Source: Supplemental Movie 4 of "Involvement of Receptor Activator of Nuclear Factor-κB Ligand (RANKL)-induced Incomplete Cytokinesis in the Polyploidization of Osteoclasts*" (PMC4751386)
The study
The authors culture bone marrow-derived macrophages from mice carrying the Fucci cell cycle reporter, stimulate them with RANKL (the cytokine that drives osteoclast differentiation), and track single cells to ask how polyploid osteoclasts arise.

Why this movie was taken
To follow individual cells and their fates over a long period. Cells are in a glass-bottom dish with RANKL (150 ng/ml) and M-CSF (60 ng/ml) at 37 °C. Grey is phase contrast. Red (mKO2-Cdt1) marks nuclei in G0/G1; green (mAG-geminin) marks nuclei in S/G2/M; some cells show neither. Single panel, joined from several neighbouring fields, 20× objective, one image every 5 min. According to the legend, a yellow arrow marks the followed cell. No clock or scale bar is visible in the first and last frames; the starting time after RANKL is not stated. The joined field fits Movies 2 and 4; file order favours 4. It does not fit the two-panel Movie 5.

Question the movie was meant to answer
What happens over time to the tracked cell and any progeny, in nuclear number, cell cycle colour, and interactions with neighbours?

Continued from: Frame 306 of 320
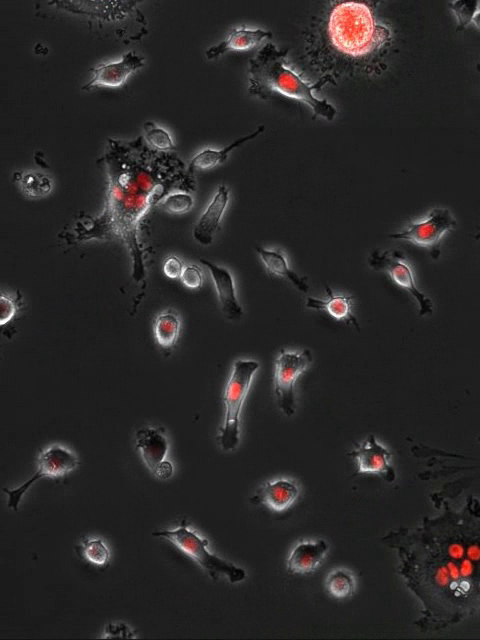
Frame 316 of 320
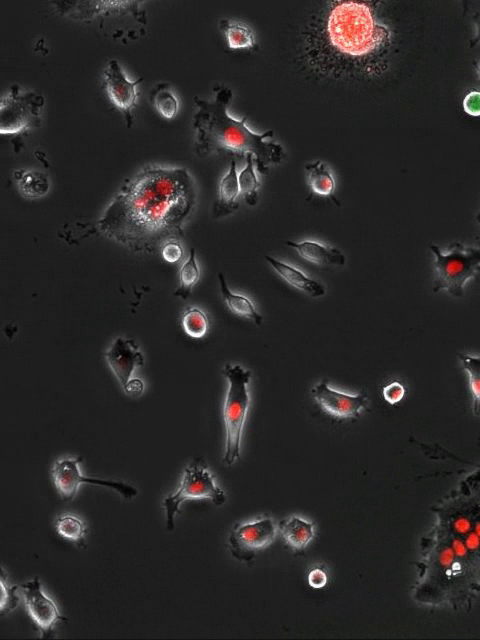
The multinucleated cell descended from the marked daughter remains in G0/G1 and gains no demonstrated nucleus; its small neighbours leave rather than fuse. It keeps its ruffles and trailing arms for about 15 minutes, draws them in by 35, and ends as a compact dome with a smoother, thin lamella. Actomyosin contraction probably pulls in the arms and crowds the roughly five Cdt1-positive nuclei and bright granules toward the centre.

The unlabelled precursors against its edge stay whole and crawl off within 25 to 35 minutes. This extends the evidence that contact alone is insufficient, and fits a lack of fusion competence in these cells. Two of the unlabelled precursors then press against a large Cdt1-positive cell, still distinct.

In the round unlabelled pair below, probably recent sisters, one cell elongates while the other stays round, so re-adhesion is again uneven. A strongly geminin-positive round cell enters at the side, showing that cycling continues alongside the multinucleated cells. The contracted giant stays inert.

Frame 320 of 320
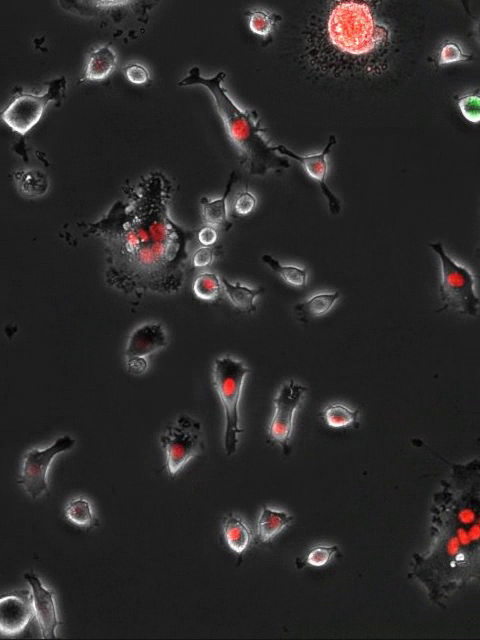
The multinucleated cell derived from the marked daughter ends the movie still in G0/G1, remodelling its edge but gaining no demonstrated nucleus. Within 10 minutes its smooth lamella breaks into ruffles, which then push out above and below the cell body, probably through renewed actin assembly. About five Cdt1-positive nuclei stay clustered, so its shape changes without disturbing the shared nuclear compartment.

The probable unlabelled sisters regain contact, and a Cdt1-positive precursor joins them in a short chain beside the large cell; all outlines survive. Two other unlabelled precursors lose contact with the large Cdt1-positive cell as it elongates. Its lower end then meets a branching Cdt1-positive cell, too recently to judge fusion.

The geminin-positive cell begins respreading with geminin retained, favouring S/G2 over completed mitosis. For the marked lineage, the sequence is division of a binucleate cell, a long G1 in which the daughter probably already held two nuclei, then late fusion with another binucleate cell and a small precursor.

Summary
Under RANKL and M-CSF, macrophage precursors cycle, pause in G1 and join into multinucleated osteoclast-like cells. A probably binucleate G0/G1 cell is present by 3.6 h and may be the tracked cell, marked from 8.3 h with two geminin-positive nuclei. Both nuclei brightened together, as expected when they share cyclin-CDK and APC/C activity. The cell rounded up at 9.5 h, lost geminin within one image by 9.8 h, and was clearly two spread daughters by 10.2 h. A thin bridge joined them for about another hour, then broke. The marked daughter showed faint Cdt1 by 12.8 h, which rose for several hours into an elongated, often two-peaked signal, so it probably held two nuclei without having visibly fused. It touched and left neighbours until about 23.9 h, when it fused with another binucleate cell, itself made by fusion at about 20.8 h. A further small cell was probably drawn in soon after. The resulting cell kept about five clustered Cdt1-positive nuclei until 26.6 h. Elsewhere, single precursors divided from the start while others fused, first convincingly near 13.2 h. Multinucleated cells enlarged without rounding or geminin, so fusion explains their growth better than mitosis does.

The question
The movie answers it largely. The binucleate cell carries both nuclei through S/G2 in step (frames 94–114), enters one shared mitosis and divides into two separate cells (frames 115–136). Failed cytokinesis is therefore not shown for this division. The marked daughter passes from unlabelled early G1 to Cdt1-positive G0/G1, touches and leaves many neighbours, and probably already has two nuclei by frames 182–188. Its Cdt1 shows no sudden gain around frame 193, when two arrows briefly appear, and no partner merges with it then. Its first visible fusion comes at frames 287–288, when two nuclei from each side share one cytoplasm; a fifth follows by frames 296–298. Three things remain open: how the original cell became binucleate, whether the daughter's paired signal is two nuclei or one lobed nucleus, and what became of the sister.

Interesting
1. A binucleate cell completed division, and its marked daughter probably was binucleate again (frames 115–208). Two spindles working side by side could pass the binucleate state on, whereas one shared spindle should give single nuclei with doubled DNA. Division is well supported; the nuclear number is likely, and the spindle route a guess. Labelled histone and tubulin, then DNA measurement in the daughters, would test it.

2. The convincing fusions involved Cdt1-positive cells, while unlabelled neighbours pressed against the final cell and left (frames 306–320). G0/G1 may favour fusion competence, or Cdt1 may simply accompany longer differentiation. My confidence is moderate, since Cdt1-positive pairs also parted. Mixing sorted Fucci populations carrying different membrane dyes, with and without G1 arrest, would separate these.

3. A giant vacuolated cell consolidated its vacuoles, then abruptly contracted and became inert with diffuse signal (frames 208–320). Excess endocytic fusion may precede death, but causation is uncertain. Dextran uptake, a viability dye, and PIKfyve or caspase inhibition would help.

